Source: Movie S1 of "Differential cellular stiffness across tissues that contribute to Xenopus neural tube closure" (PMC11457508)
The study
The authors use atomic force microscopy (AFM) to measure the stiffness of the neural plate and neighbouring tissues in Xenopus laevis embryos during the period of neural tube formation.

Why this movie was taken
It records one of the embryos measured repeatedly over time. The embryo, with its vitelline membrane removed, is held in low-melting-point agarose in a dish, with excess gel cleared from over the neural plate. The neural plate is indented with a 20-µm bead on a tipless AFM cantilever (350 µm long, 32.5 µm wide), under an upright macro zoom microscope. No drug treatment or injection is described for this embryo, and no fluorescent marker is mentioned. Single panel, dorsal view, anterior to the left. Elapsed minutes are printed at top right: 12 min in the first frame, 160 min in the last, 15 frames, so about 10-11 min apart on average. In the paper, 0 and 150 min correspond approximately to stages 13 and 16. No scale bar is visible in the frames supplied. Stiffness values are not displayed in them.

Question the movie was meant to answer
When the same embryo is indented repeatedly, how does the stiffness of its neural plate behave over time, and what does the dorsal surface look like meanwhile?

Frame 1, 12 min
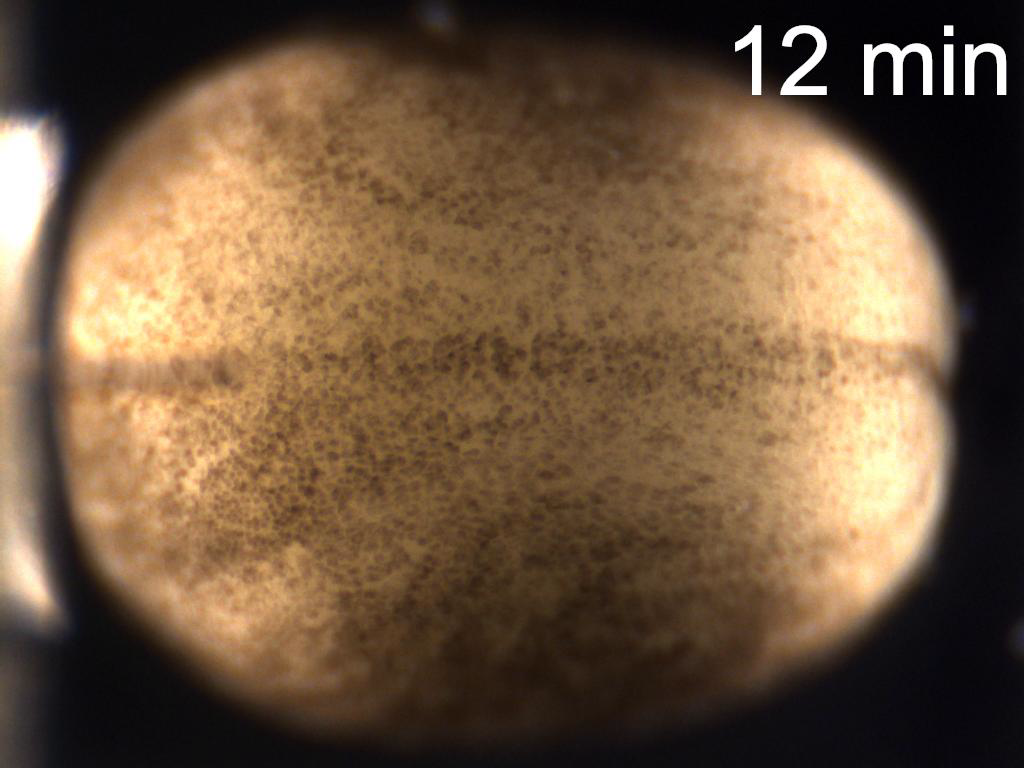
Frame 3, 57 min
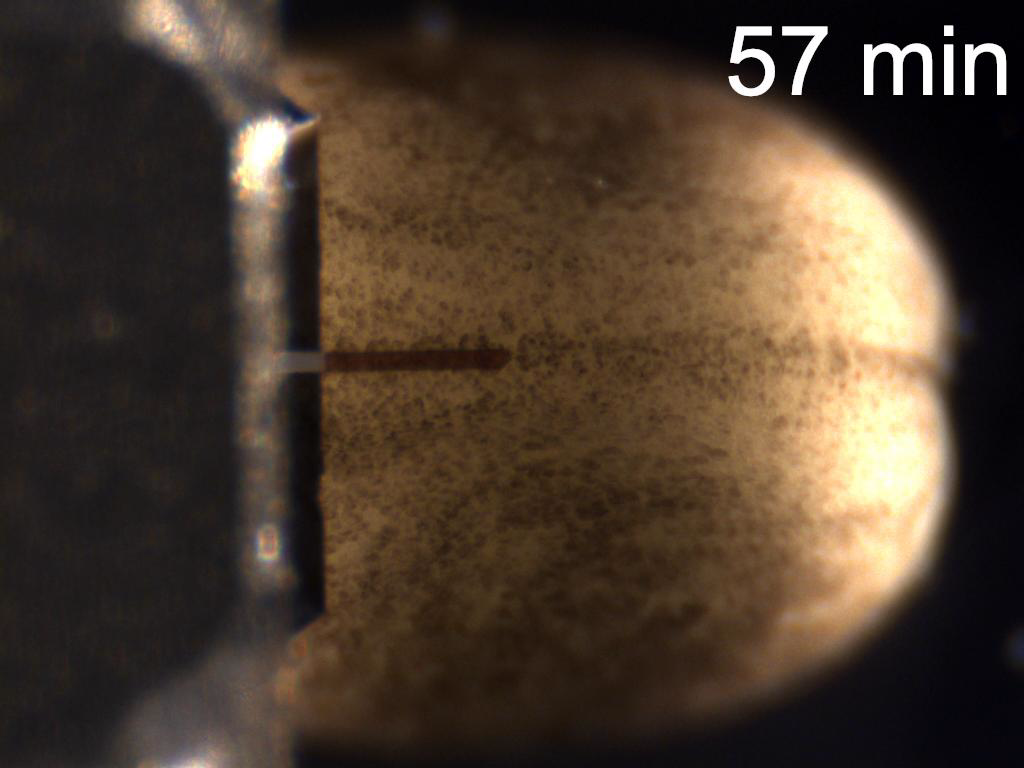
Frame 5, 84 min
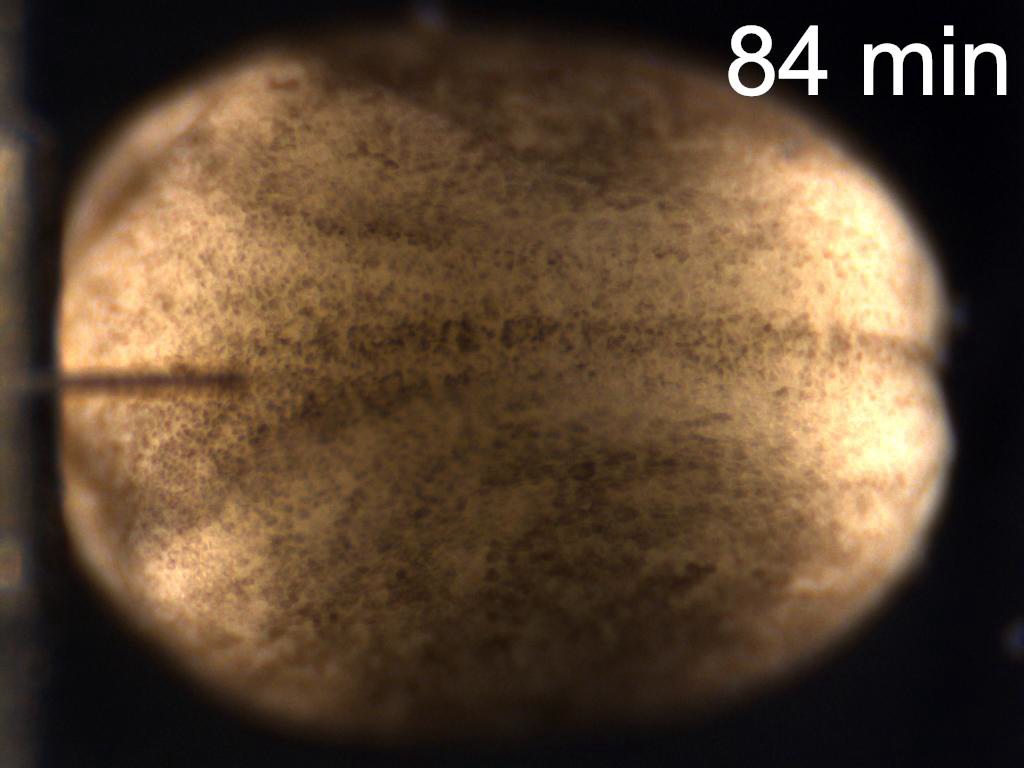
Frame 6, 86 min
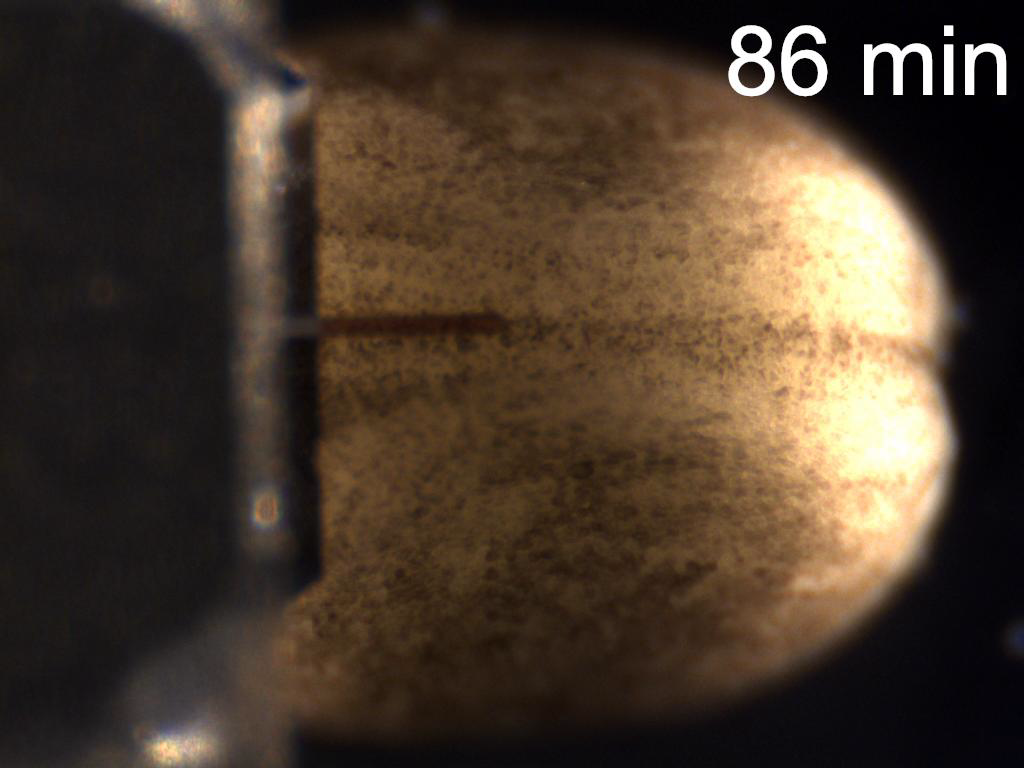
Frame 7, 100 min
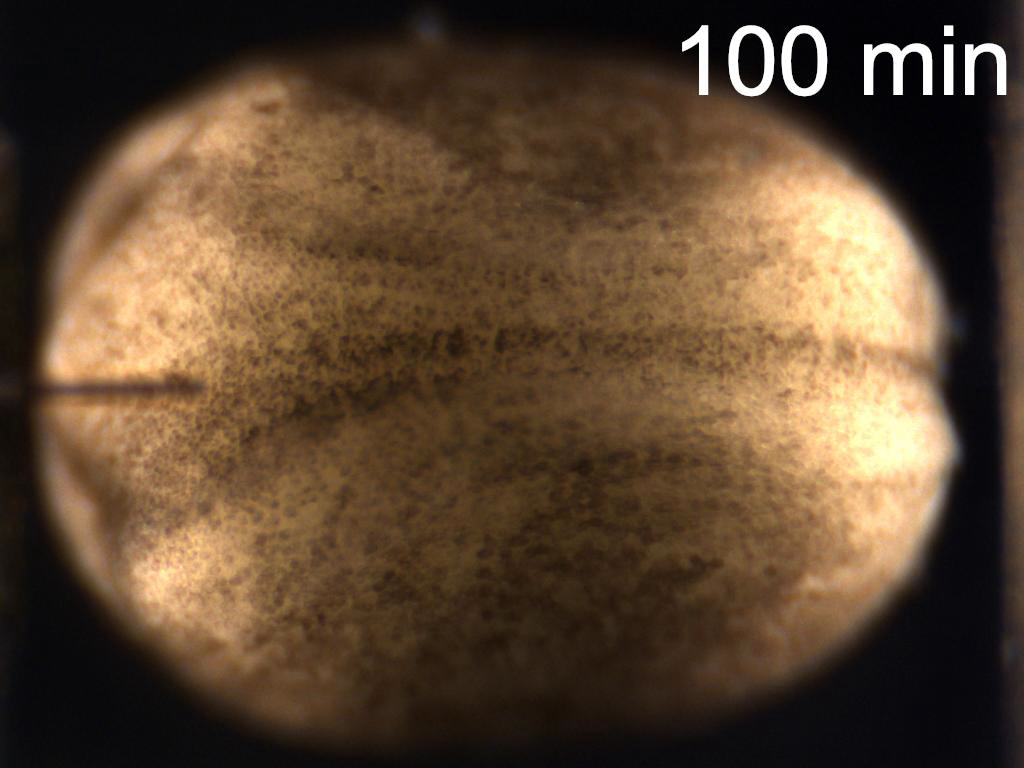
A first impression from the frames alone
The two flanks approach at almost constant absolute speed, so fractional narrowing speeds up about threefold. The separations in the notes (about 410, 335, 280, 250, 215, 180, 145 and 120 µm at 12, 57, 84, 100, 114, 129, 145 and 160 min) give a closing speed that stays near 1.7-2.3 µm/min. The rate relative to remaining width rises from roughly 0.5% to 1.3% per minute. If narrowing came only from intercalation spread evenly through the plate at a fixed strain rate, absolute speed should fall as the plate narrows. Constant speed instead fits a boundary-driven process, or a smooth handover from convergent extension to fold movement (inference). If the plate also stiffens, which the movie cannot show, driving force would probably have to rise to hold this speed.

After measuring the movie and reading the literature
Trunk neural plate narrows at near-constant projected speed
In one frog embryo seen from above, the two sides of the future spinal cord approach each other at nearly the same speed for about 2.5 hours, so relative narrowing speeds up almost threefold, while lengthening does not speed up; how much of this is tissue folding out of sight could not be tested.

First, what could not be tested: the movie gives one view from above, so cell shrinkage cannot be separated from surface turning into the groove, and no unindented embryo is available. The second embryo is against the claim in its plate band.

What is seen is a nearly linear narrowing of the trunk neural plate in one embryo. Points either side of the midline close from 220 to 52 px at 1.0-1.3 px/min while the fractional rate rises from 0.5 to 1.8 %/min. In 12 of 12 neighbouring columns along the trunk a line fits better than an exponential, and the fractional rate rises in all 12. The tracker was shown to recover both forms in synthetic movies, after an earlier version failed and its clipped tracks were replaced. Constancy is not strict: speed is flat in the more anterior columns but rises 1.3-1.5-fold in the four most posterior, and the innermost pair slows at the end.

Splitting the motion is informative. Stretch along the body axis runs at 0.25, 0.28, 0.23 and finally 0.15 %/min, while projected area loss climbs from 0.34 to 0.72 to 1.42 %/min. Elongation therefore does not supply the acceleration; disappearing area does. This favours a handover from extension to constriction and folding over a boundary motor, since narrowing is distributed across the plate. The cell behaviours themselves are inferred.

Projection limits this. Sections in Fig 4d show a groove. A hidden wall adding 33% to late width would remove about half of the acceleration; 60% would leave the linear and exponential forms close. If the correction starts early, speed rises instead. Constant speed is a property of the image, not shown for the tissue.

In the second embryo, the fold-margin band is linear, the foreshortened plate band exponential, and epidermis hardly narrows. Its axis stretch is similar in all three bands and also wanes, which suggests whole-body lengthening.

The source paper plots stiffness only; its text, Figs 1 and 4 and graphical abstract contain no kinematics. Rising apical stiffness does not establish rising force. The nearest paper I opened, PMC9340557, already describes extension followed by constriction, and PMC9868421 plots plate width over time. What is left is a numerical decomposition in one embryo, with a weak hint that lengthening overlaps with area loss. I score it as a well-measured ordinary case.

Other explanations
1. Projection artefact. Fold walls tilt out of view (groove in Fig 4d). If a 1.33 correction grows from 84 min, fractional rates become 0.59, 0.57, 1.21 and speeds 1.06, 0.75, 1.12 px/min; at 1.6 the exponential fit is nearly as good (0.026 against 0.021). If it grows from 12 min, acceleration remains but speed rises instead of staying constant. The factor 1.3 was read by eye. Roughly 0.5 that it makes up a large share of the late acceleration; it overlaps with the best explanation.

2. Boundary-driven closure. For: S2 fold-margin band moves at constant speed. Against: narrowing is distributed (width ratios 0.22 upper, 0.24 mid, 0.36 lower), and published epidermal movement is passive, pulled by the plate. About 0.1.

3. Uniform intercalation at fixed strain rate. Against in the main movie: 12 of 12 columns prefer linear, and 1.43-fold AP stretch at constant area predicts width 0.70, not 0.23. For: S2's plate band is exponential. About 0.1.

4. Tracking or identity error. Clipping found and fixed; both synthetic cases recovered. About 0.05.

5. Stiffening requires rising force. Untested: apical modulus at 3-µm depth is not in-plane viscous resistance, and no force is measured.

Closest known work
Nearest: PMC9340557 (opened, result passages; figures not viewed). Xenopus closure is biphasic: posterior convergent extension, then plate-wide apical constriction. It quantifies apical area, AP/ML length of cell collectives and NTC rate, and says epidermal velocity rises slightly in extension and dramatically in constriction. Same: lengthening first, area loss later. Differs: near-constant projected speed here, and tissue AP stretch continuing at a reduced rate during area loss where it reports cell-collective AP length falling.
PMC9868421 (opened by keyword): neural plate width against time at three AP levels (Fig 3E) and boundary velocity; I could not see whether the curve is linear, so the linear form may already be plotted.
PMC9010020 (opened by keyword): cell-level constriction at st 13-18; no speed law in passages returned.
PMC5106510 (opened by keyword): simulated gap distance.
PMC5897727, PMC6633395, PMC10733383, PMC5896886: abstract openings only.
Left as new: only the numerical decomposition in this embryo.

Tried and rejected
Dense optical flow stopped before finishing. First tracks were clipped by the search window in the 12-43 min step; a check rests on them and is used only for the size of the curvature effect. First S2 tracking kept about 6% of points and was fixed by global pre-alignment (90%). Outline-based roll correction was not trusted because the detected outline jumps. The claim of strictly steady AP elongation was dropped: the rate falls after 145 min. Searches for a constant-speed law found none in titles or abstracts. Christodoulou and Skourides 2015 was not found in the open set.

